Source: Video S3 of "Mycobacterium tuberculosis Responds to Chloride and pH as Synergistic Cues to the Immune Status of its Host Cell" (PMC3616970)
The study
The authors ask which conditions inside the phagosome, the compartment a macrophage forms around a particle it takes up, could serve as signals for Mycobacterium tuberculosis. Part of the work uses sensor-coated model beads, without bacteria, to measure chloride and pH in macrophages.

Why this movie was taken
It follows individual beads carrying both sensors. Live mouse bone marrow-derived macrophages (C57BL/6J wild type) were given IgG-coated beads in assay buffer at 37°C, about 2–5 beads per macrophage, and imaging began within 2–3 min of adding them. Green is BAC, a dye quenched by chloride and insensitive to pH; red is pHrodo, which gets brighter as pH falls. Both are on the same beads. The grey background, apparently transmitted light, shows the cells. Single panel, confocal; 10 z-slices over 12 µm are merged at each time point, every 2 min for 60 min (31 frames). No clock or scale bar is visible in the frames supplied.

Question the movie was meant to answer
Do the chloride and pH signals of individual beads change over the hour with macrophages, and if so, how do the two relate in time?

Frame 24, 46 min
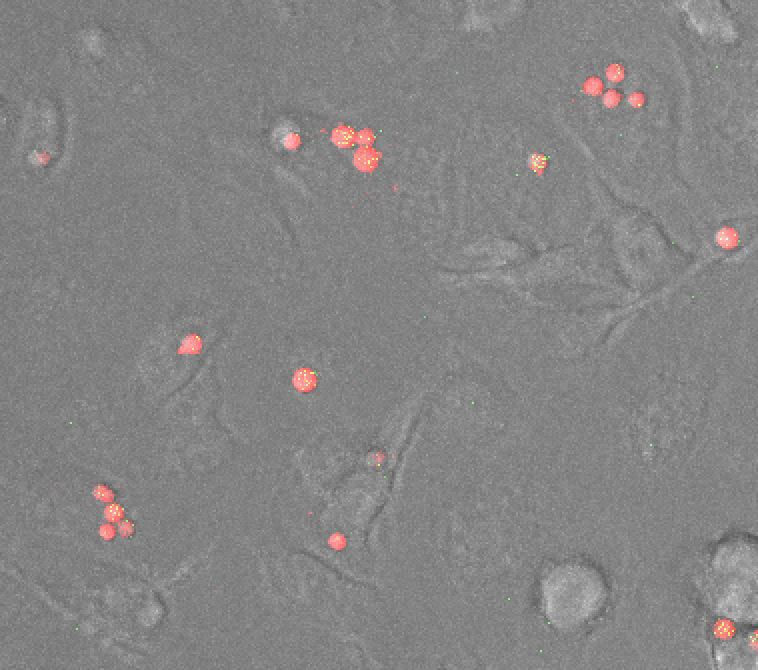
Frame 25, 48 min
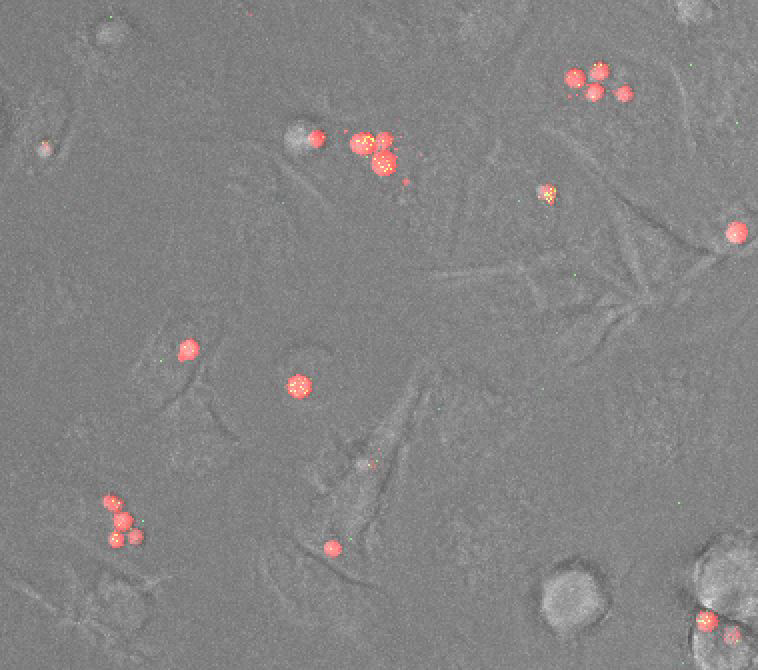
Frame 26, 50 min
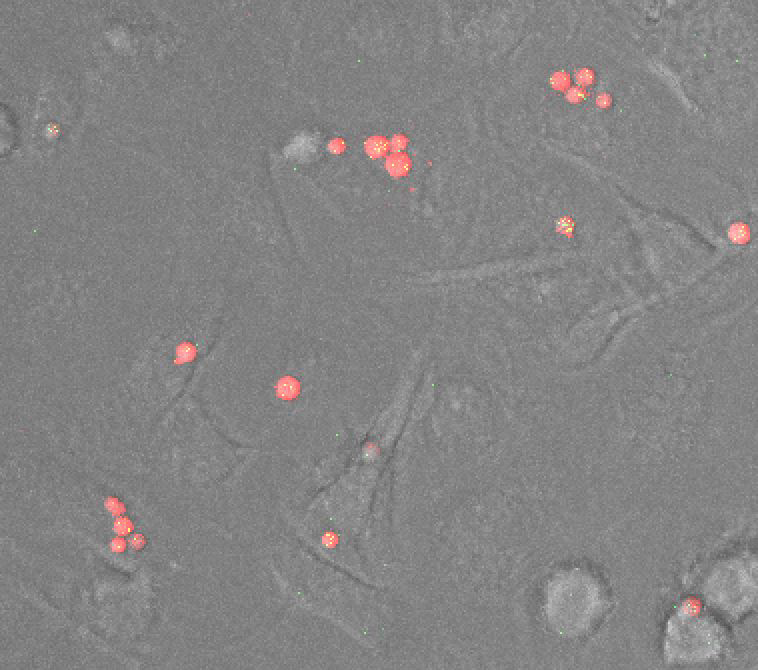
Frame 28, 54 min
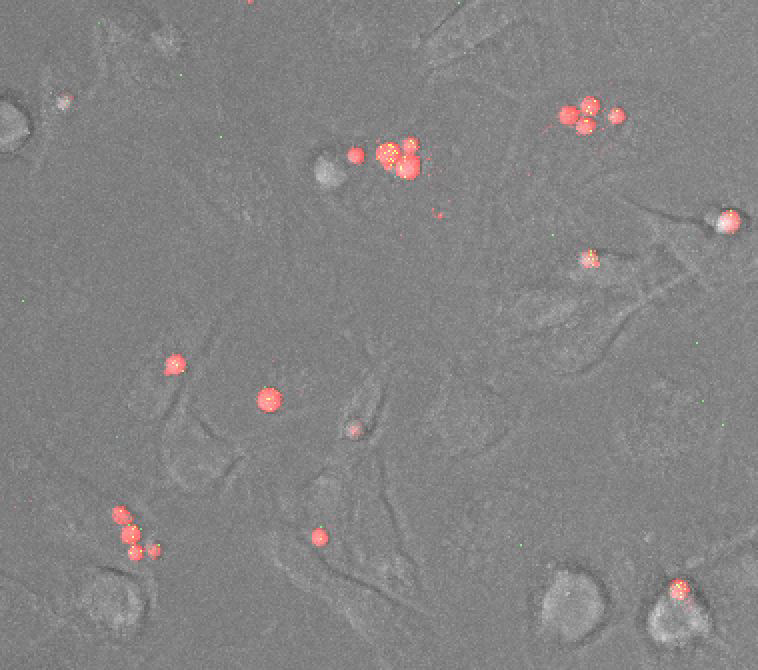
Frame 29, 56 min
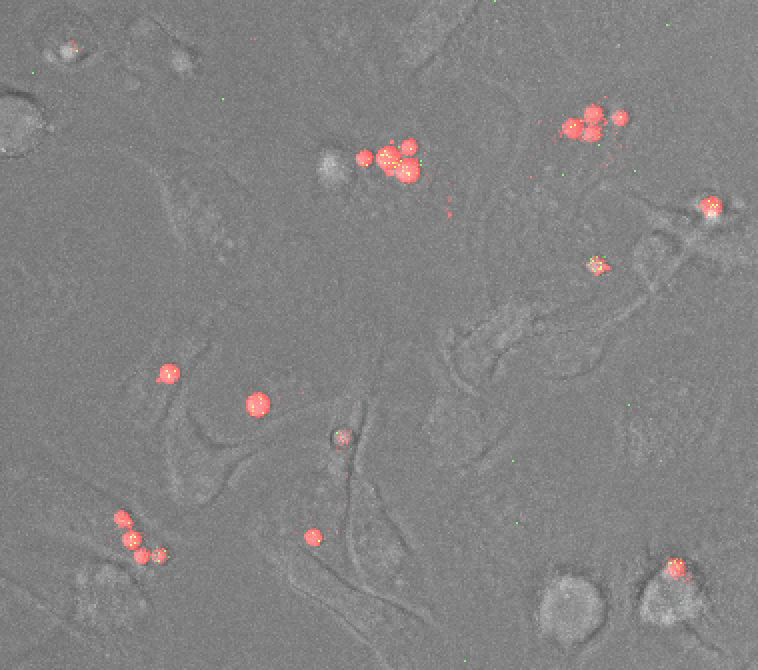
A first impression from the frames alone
PHrodo-positive specks appear mainly in the last quarter hour, with little or no BAC, often on the leading side. Seen: small pHrodo spots become common from about 46 min. They lie largely ahead of the moving upper-left cluster and around the four-bead group, and a few appear beside the central bead by 56-60 min. They show no evident BAC. Inference: sensor may leave phagosomes late in acidic carriers, as digestion frees labelled material, and be carried toward the cell front. Lack of BAC could reflect quenching, or release of pHrodo alone. If sensor leaves the beads, a steady bead pHrodo could hide opposing changes in pH and dye load.

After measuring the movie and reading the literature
Red sensor specks around some swallowed beads
Late in the hour, tiny red spots of the acid-sensing dye gather around two of eight tracked beads or bead groups inside macrophages, perhaps because bits of the bead coating leave in small acidic packets, though what the spots are was not tested.

No test of what the specks are is available: there is no membrane marker, protease or bafilomycin control, or pH-insensitive dye on these beads, and the one related macrophage movie, S1, shows none (0 of 1). What follows separates what is seen from that gap.

Seen. Small red specks lie around the upper-left cluster from 46 min and the upper-right four-bead group from about 52 min. Mean red in a ring around all beads stays near zero from 18 to 40 min and reaches 0.080 in the last four frames; epoch means in the other three movies stay between -0.005 and 0.007. By group, the late rise is clear in 2 of 8, weak in 1, small or transient in 2 and absent in 3, so acid beads do not all do this.

Measurements against. Counted red components exceed a codec control only modestly. A blob detector rose for red and negative artefacts alike, and far-field red blobs also rose, below the negative control. A few far-field dots are visible. I therefore rely on the ring mean and on looking.

Two corrections. Onset is not confined to the last quarter hour: a lump on an upper-left bead at 22-26 min lies apart by about 28 min, and the left bead's bulge is followed by a separate spot at 58-60 min, 2 of 8 groups. Two-minute sampling cannot prove budding. And the leading-side claim holds in 2 of 3 groups with specks, reversing at the central bead; even the upper-left cluster had no such bias at 38-44 min. The cell front could not be identified, and movement to the lysosome-rich centre fits as well.

Missing BAC is uninformative: about 0.4 grey levels of green would be expected.

Inferred. I favour protein-bound pHrodo leaving in small acidic carriers, at about 60%. A display floor hiding earlier specks is the main rival. Dye picked up from the medium is less likely because far-field mean red stays near zero, though bead-free cells were not segmented. Displayed red outside the two main groups is about 0.6-3.8% of bead red, but saturation leaves true sensor loss unknown.

Figure 1, the supplement text and the passages read mention no specks; supplementary figure pages were judged by legend only. The nearest paper, PMC7984381, already describes phagosome tubulation, fission and dispersal of cargo label, scored after hours; coat loss from similar beads is also reported. What may be new is only earlier timing on silica beads, in one movie.

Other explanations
1) Late crossing of a display floor: specks were present earlier but dimmer or less acidic. For: a black-level cut could hide faint red. Against: ring mean flat in frames 10-21. About 18%.
2) Lysosomes that took up dye shed into the medium. For: a few far-field dots and more far-field blobs late. Against: negative-artefact blobs exceed them and far-field mean red stays near 0. Cells without beads were not segmented. About 8%.
3) Autofluorescence or light damage. Against: no rise in S1, but S1 used 594 nm, not 543 nm. About 5%.
4) Codec noise or bead glare. For: both blob signs rise late. Against: specks are visible, one-sided in UL/UR, and bright beads in the other movies give no ring rise. About 5%.
5) Bead fragments or debris: could explain one detached spot, not many late specks. About 4%.

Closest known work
Nearest: PMC7984381 (opened), guide to phagosome dynamics. Same: phagosome tubulation and fission, and dispersal of label from pre-labelled cargo into vesicles, used as an assay of phagosome resolution. Differs: degradable prey, pH-insensitive dye, at least 3-8 h. Left as new: only a possible earlier example (within 1 h) around undegradable silica beads, uneven between groups, without marker proof.
PMC9163141 (opened): same bead type in mouse macrophages with pHrodo, DQ-BSA and AF647; coating products lost while the bead stays. Differs: sudden release out of the cell over 2-10 h, no cytosolic rise.
PMC7946854 (opened): review; transient fusion-fission and movement of phagosomes to the perinuclear lysosome-rich region.
PMC10456865 (opened): pHrodo/DQ-BSA silica beads; coating digestion, no specks in passages seen.

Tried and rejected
First speck counter: contaminated by green bead edges. Stricter counter: missed chroma-smeared specks. Blob detector with negative control: rose for both signs, near and far, so it does not support the finding. Ring-mean frames 5-9: unreliable. 'Cell front' reading: rejected, 1 of 3 groups reverses and the front was not identified. BAC absence: rejected as evidence, expected green too low. 'Last quarter hour only': rejected, earlier lumps at 22-28 min.

